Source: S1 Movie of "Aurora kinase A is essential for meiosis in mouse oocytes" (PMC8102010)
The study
The authors delete the Aurka gene specifically in growing mouse oocytes (Aurka fl/fl with Gdf9-Cre) and ask what the kinase AURKA does in meiosis I, and whether its relatives AURKB and AURKC can replace it.

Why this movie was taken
It compares live oocytes maturing in vitro. Five columns, left to right: wild type (WT), knockout (KO), and KO injected with RNA for AURKA-EGFP, AURKB-EGFP or AURKC-EYFP. Top row: fluorescence, with chromosomes magenta (H2B-mCherry), microtubules green (SiR-tubulin) and the added tagged kinase gray/white (last three columns only). Bottom row: what appears to be transmitted light of the same oocytes. Light-sheet imaging, shown as maximum-intensity projections; one frame every 10 min. The printed clock (h:min) is relative to nuclear envelope breakdown and runs from -00:10 to 12:00; the KO+Aurka column starts at 00:00. Scale bar 10 µm.

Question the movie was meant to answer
How do spindle formation, chromosome behaviour and cell division compare among the five conditions, and where does each added kinase localize?

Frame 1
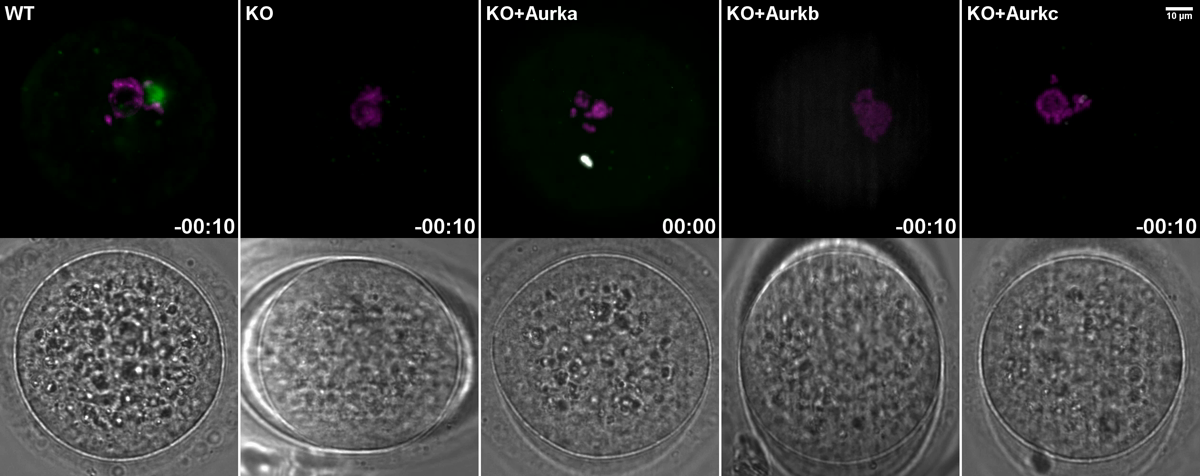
Each column follows one fully grown mouse oocyte about to leave its long prophase arrest. These cells have no centrioles. From other work, acentriolar microtubule-organizing centers (MTOCs) fragment and spread around the chromosomes after nuclear envelope breakdown, then sort into two poles. The resulting spindle aligns the bivalents and migrates to the cortex, where homologs separate and a small polar body is cut off. AURKA normally acts at MTOCs and spindle poles, while AURKB and AURKC serve mostly with the chromosomal passenger complex on chromosomes. Deleting Aurka and adding back each kinase tests whether that role is unique.

At this point all five oocytes are still single, undivided cells without a spindle. The WT oocyte, ten minutes before breakdown, holds its chromatin in a ring, probably around the nucleolus, with one dense tubulin mass beside it, probably a large MTOC. The KO shows compact chromatin but no comparable tubulin focus, which could reflect weak nucleation or merely weak labelling. In KO+Aurka, already at breakdown, the chromatin is in separate clumps and AURKA-EGFP concentrates in one compact body away from them, probably an MTOC. AURKB-EGFP is faint and spread through the cytoplasm. AURKC-EYFP shows at most a trace beside the ringed chromatin.

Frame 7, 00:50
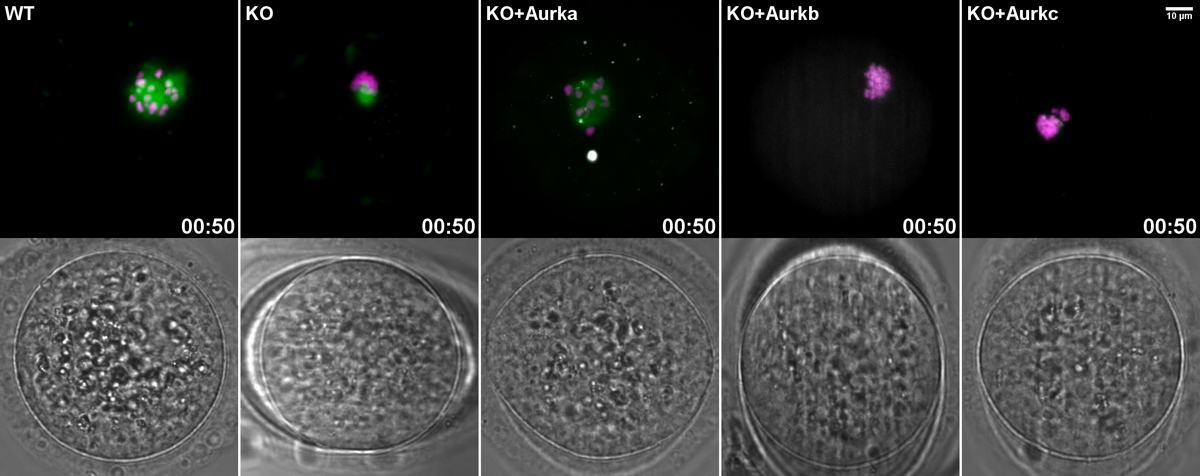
Nuclear envelope breakdown has let microtubules reach the chromosomes, and the oocytes already differ in how well they use them. In WT, the chromatin first collapses beside the tubulin mass. Microtubules then expand through it within about 20 min, and by 00:40 to 00:50 separate bivalents ring a rounded microtubule ball, probably pushed outward as the ball grows.

The KO starts later and smaller: its tubulin appears at 00:10 on one side of the chromatin and still only caps a compact clump. From 00:30, several faint tubulin patches also appear apart from it, most near the oocyte periphery. Nucleation therefore happens but is poorly gathered around chromosomes, probably because MTOCs fail to fragment and spread; in other work AURKA controls MTOC fragmentation (PMC11461192).

Added AURKA restores a dispersed array with individual chromosomes around it. Small AURKA foci appear at its edge and in the cytoplasm, probably MTOCs, while the large body stays outside and could be an unfragmented MTOC or an overexpression aggregate.

With AURKB or AURKC, chromosomes condense but stay clustered without visible microtubules. AURKB fills a cloud around the chromatin at 00:10, probably the former nucleus, and the chromatin pales at once, so part of AURKB probably binds chromosomes while the rest stays cytoplasmic. Small AURKC foci beside the chromatin disappear into it by 00:40; its slower paling is weaker evidence.

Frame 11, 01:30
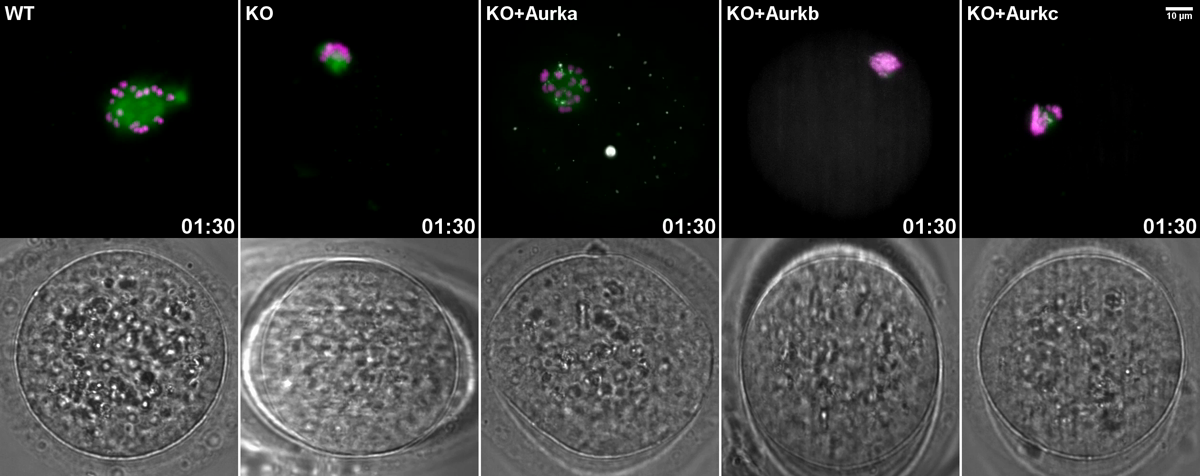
The WT oocyte is beginning to turn its microtubule ball into a spindle. Bivalents stay on its surface until about 01:10. The ball then elongates and, by 01:20, pushes out a narrow tubulin-rich projection with a few chromosomes along its base. This is probably an MTOC cluster driven outward by microtubule-sorting motors, an early pole, although a late-joining MTOC could look similar.

KO+Aurka keeps a rounded array without clear poles, but the outlying chromosome has joined the ring. AURKA foci persist around and within the array, consistent with several unsorted MTOCs. The large body remains separate, and the gap widens from about 19 to 32 µm.

In the KO, the chromosome unit and the nearest tubulin patch meet. The patch brightens about 12 µm from the chromatin, the unit moves more than 10 µm toward it and the cortex, and by 01:30 the two have joined, giving the chromatin a second tubulin domain. Microtubule motors may have drawn them together; actin or cytoplasmic flow could also carry the unit.

KO+Aurkc now shows weak tubulin between parted chromosome groups, suggesting delayed, limited nucleation. KO+Aurkb chromatin becomes more compact and paler, still without evident microtubules, with AURKB also spread through the cytoplasm.

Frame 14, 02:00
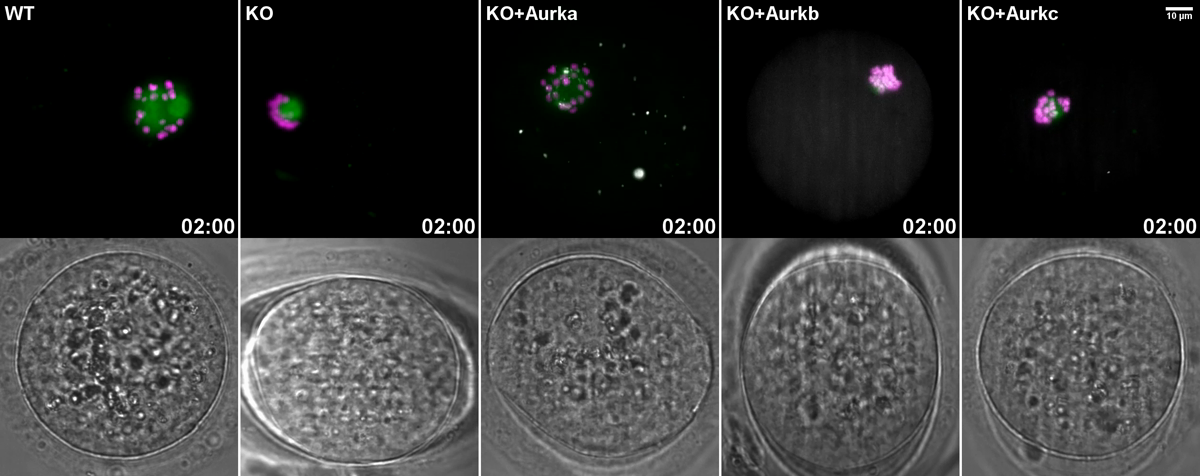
The WT oocyte is folding its side projection back into the main microtubule array rather than extending it into a pole. The dense tip shortens and broadens after 01:40, and by 02:00 it sits as a round tubulin-rich domain against the ball, with bivalents still on the surface. This favours an MTOC cluster merging with the array over my earlier early-pole reading, although tilting toward the viewer could also shorten it.

In the KO, tubulin lies on more than one side of the chromatin until 01:50, after the patch joined; by 02:00 one small ball remains with the chromatin opened from a cap into a crescent around it. Fusion of the two microtubule domains probably contributes. The unit also turns and travels about 30 µm, but the oocyte outline shifts too, so cell rolling may explain this and weakens my earlier inference about migration.

KO+Aurka remains unsorted, with AURKA foci still in its rounded array, and its large AURKA body ends up about 40 µm away. KO+Aurkc chromosomes now surround a small tubulin core, while KO+Aurkb gains its first faint tubulin signal at one chromatin edge: nucleation is delayed, not absent. Pale chromatin may partly be tubulin overlap, so AURKC localization there remains uncertain.

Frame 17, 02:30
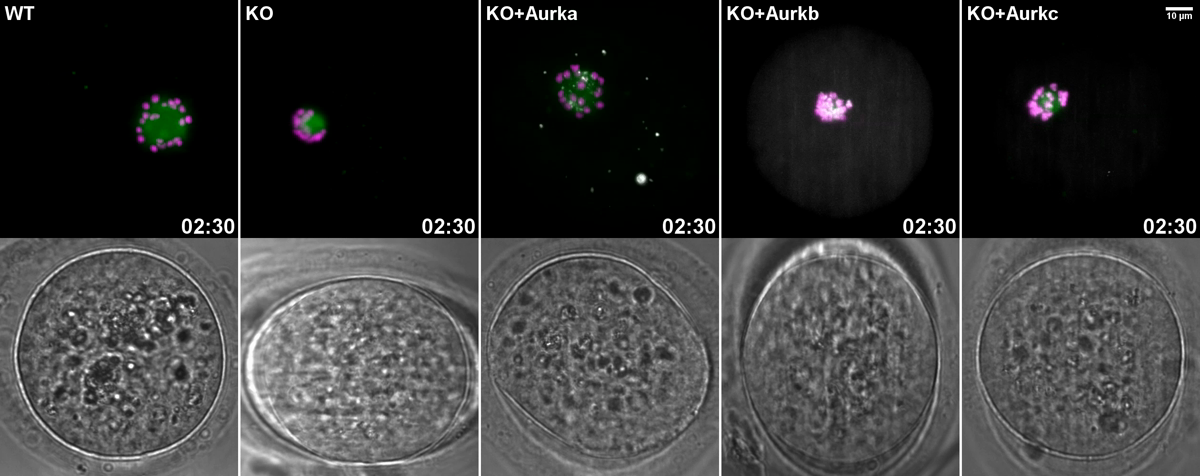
The WT oocyte completes the merger suggested earlier. Its dense tubulin domain disappears as a separate feature, and by 02:30 individual bivalents surround one round, fairly uniform microtubule ball. No poles are evident, so sorting into a bipolar spindle still lies ahead. KO+Aurka resembles it in bivalent dispersion, but AURKA foci remain scattered in the array and its large body stays outside.

In the KO, chromatin spreads further around the tubulin ball, but the unit stays small and chromosomes remain crowded. It shifts inward, which fits passive drift or cell rolling better than directed migration to the cortex.

KO+Aurkc chromosomes open gradually around an enlarging tubulin core, probably pushed apart by its growth. KO+Aurkb chromatin travels roughly 20 µm inward while gaining only slight internal gaps, and one chromosome protrudes; rolling could again contribute. The cluster pales further, which fits AURKB on chromosomes as suggested at 00:10, although tubulin overlap now adds to it; diffuse AURKB still fills the cytoplasm.

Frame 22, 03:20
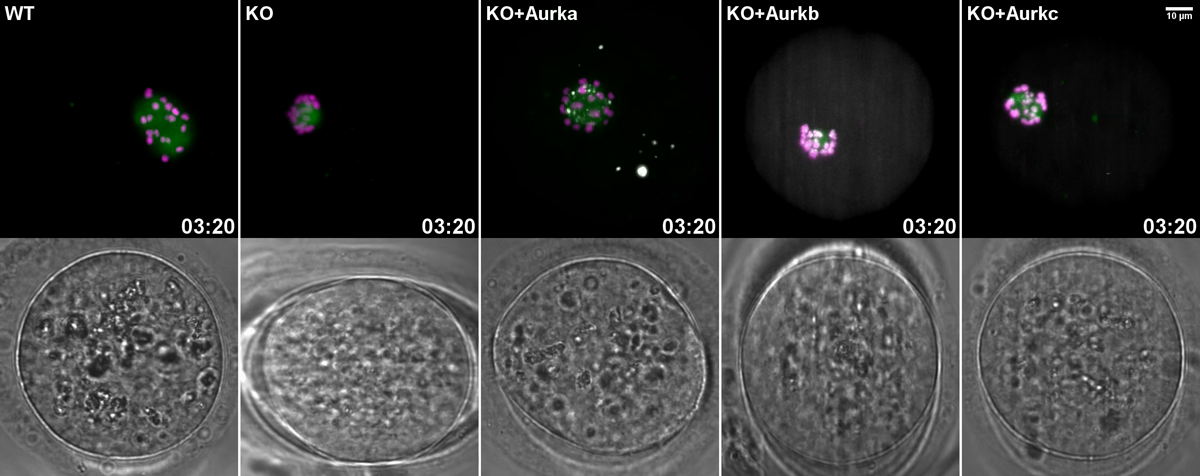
The WT oocyte is probably starting to turn its microtubule ball into a bipolar spindle. The array lengthens from about 03:00. By 03:20 it is oval, with bivalents leaving their even ring to lie across it and one tubulin-rich end nearly free of chromosomes. Motors sorting MTOCs toward two poles could do this, though no focused poles show yet.

KO+Aurka stays rounded, its AURKA foci still unsorted. In the KO, chromatin closes around a small tubulin core that begins to fade rather than grow, consistent with microtubules that are poorly nucleated or poorly maintained.

KO+Aurkb now follows KO+Aurkc after a delay: from 02:50 a tubulin core opens the cluster into a crescent. The KO+Aurkc core grows too, and a separate tubulin focus persists in its cytoplasm from 03:10, probably an MTOC outside the array. Chromosomes over microtubules look whiter in these two oocytes than in WT. This adds to the evidence for AURKB on chromosomes; for AURKC it is only suggestive, since tubulin overlap or display scaling could produce it.

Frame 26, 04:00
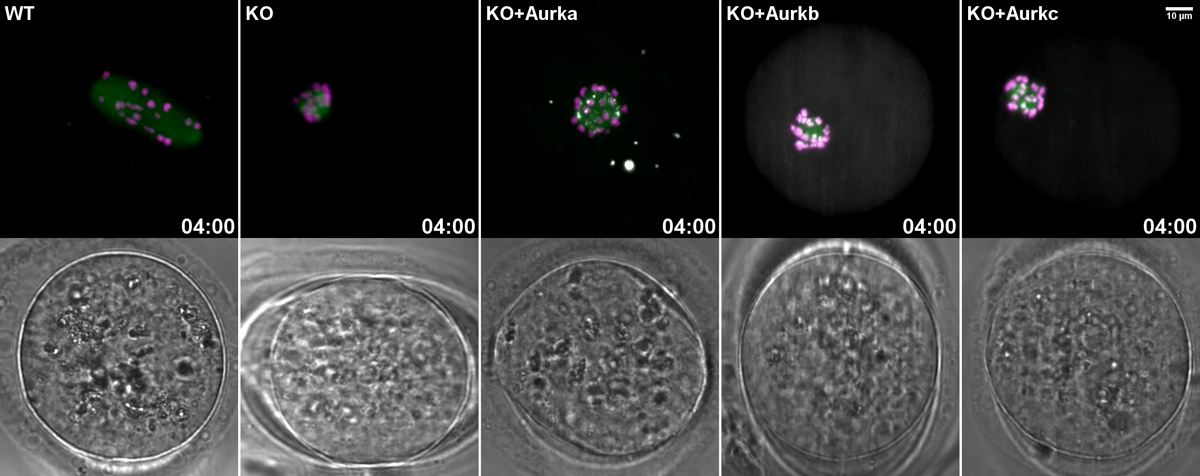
The WT oocyte now converts its microtubule ball into an elongated bipolar spindle, confirming the start suspected at 03:20. Lengthening is slow until about 03:40, then fast: the array nearly doubles, to roughly 45-50 µm, and narrows. This fits motors such as kinesin-5 sliding antiparallel microtubules while MTOCs sort to opposite ends. Bivalents are strung along the spindle, some near its broad ends, so polarity precedes alignment; this is prometaphase.

No KO-background oocyte elongates. The KO keeps a small, crowded unit. KO+Aurka stays round with scattered AURKA foci, so AURKA has restored array growth but not yet pole sorting. Its large AURKA body steadily approaches the array, from about 32 to 24 µm away in projection, perhaps drawn in by motors along microtubules.

KO+Aurkb chromosomes nearly encircle their tubulin core, which remains small, as does that of KO+Aurkc. The latter's cytoplasmic tubulin focus vanishes after 03:30, so it was transient or left the imaged volume, weakening my MTOC reading.

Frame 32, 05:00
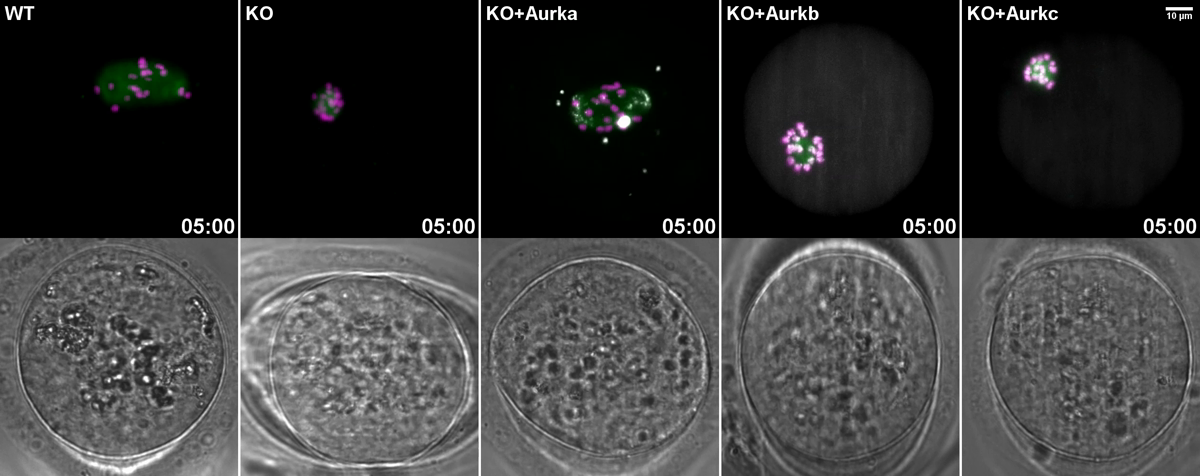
Added AURKA now restores pole sorting as well as array growth, about an hour later than WT. The KO+Aurka array stays round until about 04:40, then lengthens within 20 min to roughly 30 µm, while AURKA foci leave its interior and gather at both ends. This is how MTOCs sorted to two poles by motors would look. The large AURKA body covers its last stretch quickly and touches the array by 04:50, but sits on its flank, not at a pole. Its arrival coincides with elongation, though one oocyte cannot show that it triggers it.

The WT spindle swings around, then appears shorter and broader, about 35 µm by 05:00. This could be true shortening or tilting toward the viewer; bivalents remain scattered along it, still unaligned.

The KO unit stays compact, and its tubulin signal falls to about half its 02:30 level, so it is losing microtubules instead of sorting them, unless the dye signal fades. KO+Aurkb chromosomes now fully ring their core, especially at 04:40 to 04:50, without poles forming. KO+Aurkc turns briefly oval around 04:20, then compacts again, so bipolarity is not sustained.

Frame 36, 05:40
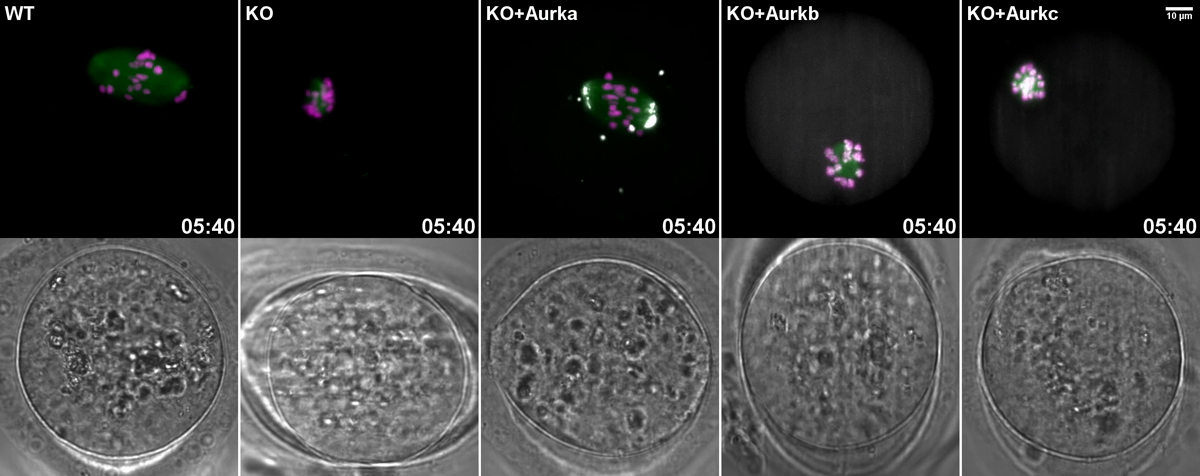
Added AURKA now builds a spindle with two marked poles, and its chromosomes begin to line up. In KO+Aurka, the large AURKA body slides from the flank to one spindle end by about 05:10, stretches along it by 05:20, and stays there. AURKA caps both ends, while most bivalents leave the pole regions for a loose central band. Motors probably carried the body poleward and MTOC material then merged into the pole, which now favours an MTOC over an inert aggregate.

The WT spindle stays near 35-37 µm. Its bivalents crowd toward the middle, but several remain near the ends: congression is incomplete, slightly less advanced than in KO+Aurka.

The other oocytes still lack poles. The KO unit stays small and crowded. KO+Aurkb chromosomes encircle a tubulin core that breaks through the ring by 05:40; the unit travels about 16 µm, mostly along the cortex, but also comes some 4 µm nearer to it, so rolling and real approach may both contribute. KO+Aurkc chromosomes crowd over their core, though a turned array could look similar.

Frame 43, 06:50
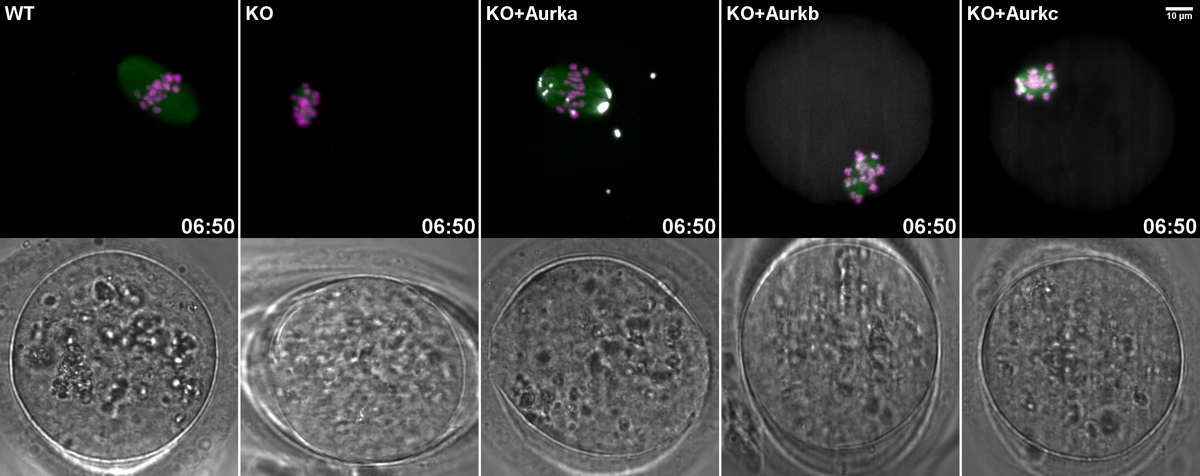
Congression is now completing in the two oocytes with AURKA. In KO+Aurka, bivalents form a central band by 05:50 and keep it to 06:50, consistent with balanced pulling by opposite kinetochores and polar pushing. AURKA stays mainly at both poles, but small foci appear among the chromosomes from 06:30, perhaps unsorted MTOC fragments. One focus outside the spindle brightens, probably after merging with a second focus around 06:30, but has not joined a pole, so recruitment of MTOC material is probably incomplete.

WT still has outlying bivalents at 06:10 but gathers them into a midspindle plate by 06:30 to 06:40. Its spindle then tilts and shifts about 7 µm toward the cortex; this could begin migration, though rolling remains possible.

The KO unit stays crowded, with tubulin barely distinguishable. KO+Aurkb comes within about 11 µm of the cortex and lengthens briefly, to about 21 µm at 06:20 to 06:40, without forming poles or a plate. KO+Aurkc lengthens to about 19 µm at 06:40, with bright signal at one end, and shortens again by 06:50, but shows no aligned chromosomes. So neither relative has yet replaced AURKA in pole organization.

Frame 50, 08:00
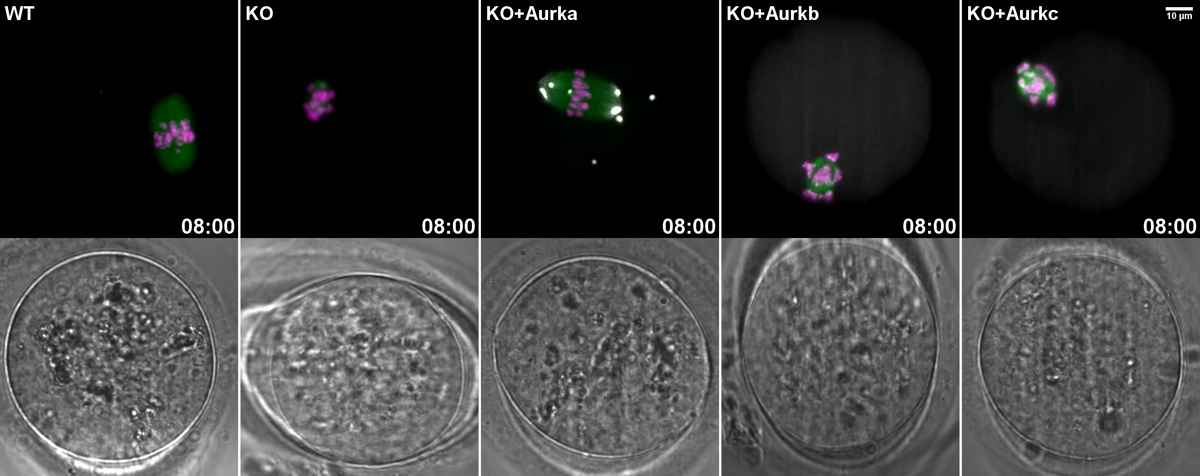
Both oocytes containing AURKA now hold a metaphase-like spindle, and no oocyte has begun anaphase. The WT spindle swings until its plate lies across the long axis, and it moves roughly 15-20 µm. Only a small part of that brings it nearer the cortex, and the cytoplasm rearranges too, so rolling may contribute. Its apparent shortening to about 30 µm could be tilt.

In KO+Aurka, the plate tightens by 08:00. The AURKA focus left outside the spindle touches one pole by 07:20 and stays against it, slightly apart at times, to 08:00. This late delivery, probably motor-driven, supports continued MTOC recruitment.

Both relatives come closest to a spindle shape here without keeping it. KO+Aurkb lengthens again around 07:10 to 07:30, then rounds up. KO+Aurkc becomes an oval of about 20 by 13 µm from 07:20 to 07:40, then shortens, with chromosomes in its centre and around its rim but no focused poles. In both, separate bivalents give way to fewer, larger groups around the tubulin core, including a curved band in KO+Aurkc from 07:40. Unbalanced microtubule forces could gather them this way, though projection overlap may exaggerate it. The KO stays a small, crowded clump.

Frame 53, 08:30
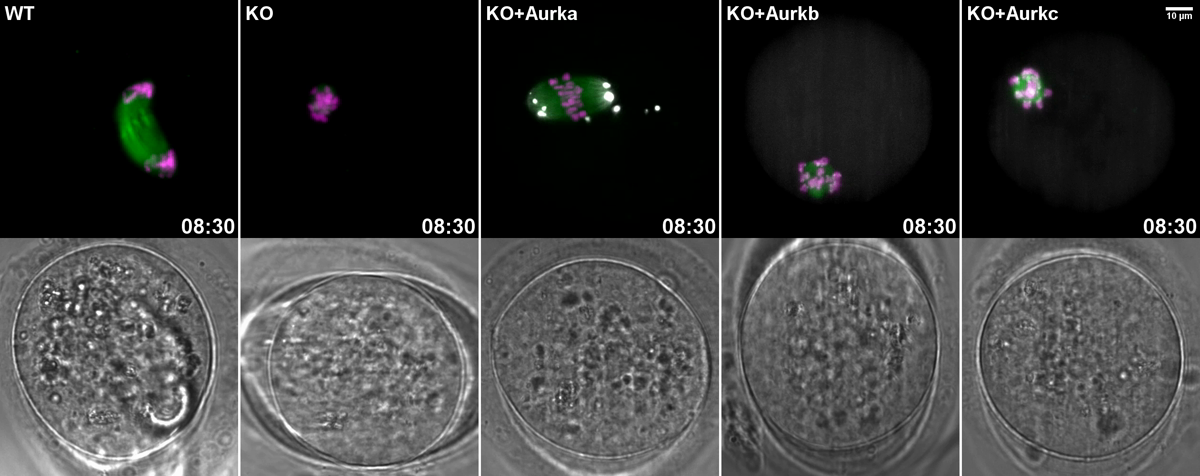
The WT oocyte separates its homologs and begins to divide. Between 08:00 and 08:10 its metaphase plate splits into two sets already about 18 µm apart, then separation slows, reaching nearly 30 µm by 08:30. From other work, APC/C-driven securin and cyclin B1 destruction would free separase to cleave arm cohesin. Dense microtubules remain between the sets, probably a central spindle pushing them apart and positioning the furrow. The cortex indents by 08:10, then folds deeply along the bending spindle, with a bulge around one chromosome set. This fits actomyosin building a polar body, but closure is not yet visible.

KO+Aurka remains in metaphase; its plate looks looser and tilted at 08:30, but no two sets have separated. Another cytoplasmic AURKA focus reaches the spindle edge, supporting continued recruitment.

The KO, KO+Aurkb and KO+Aurkc units stay compact, without sustained bipolarity or anaphase.

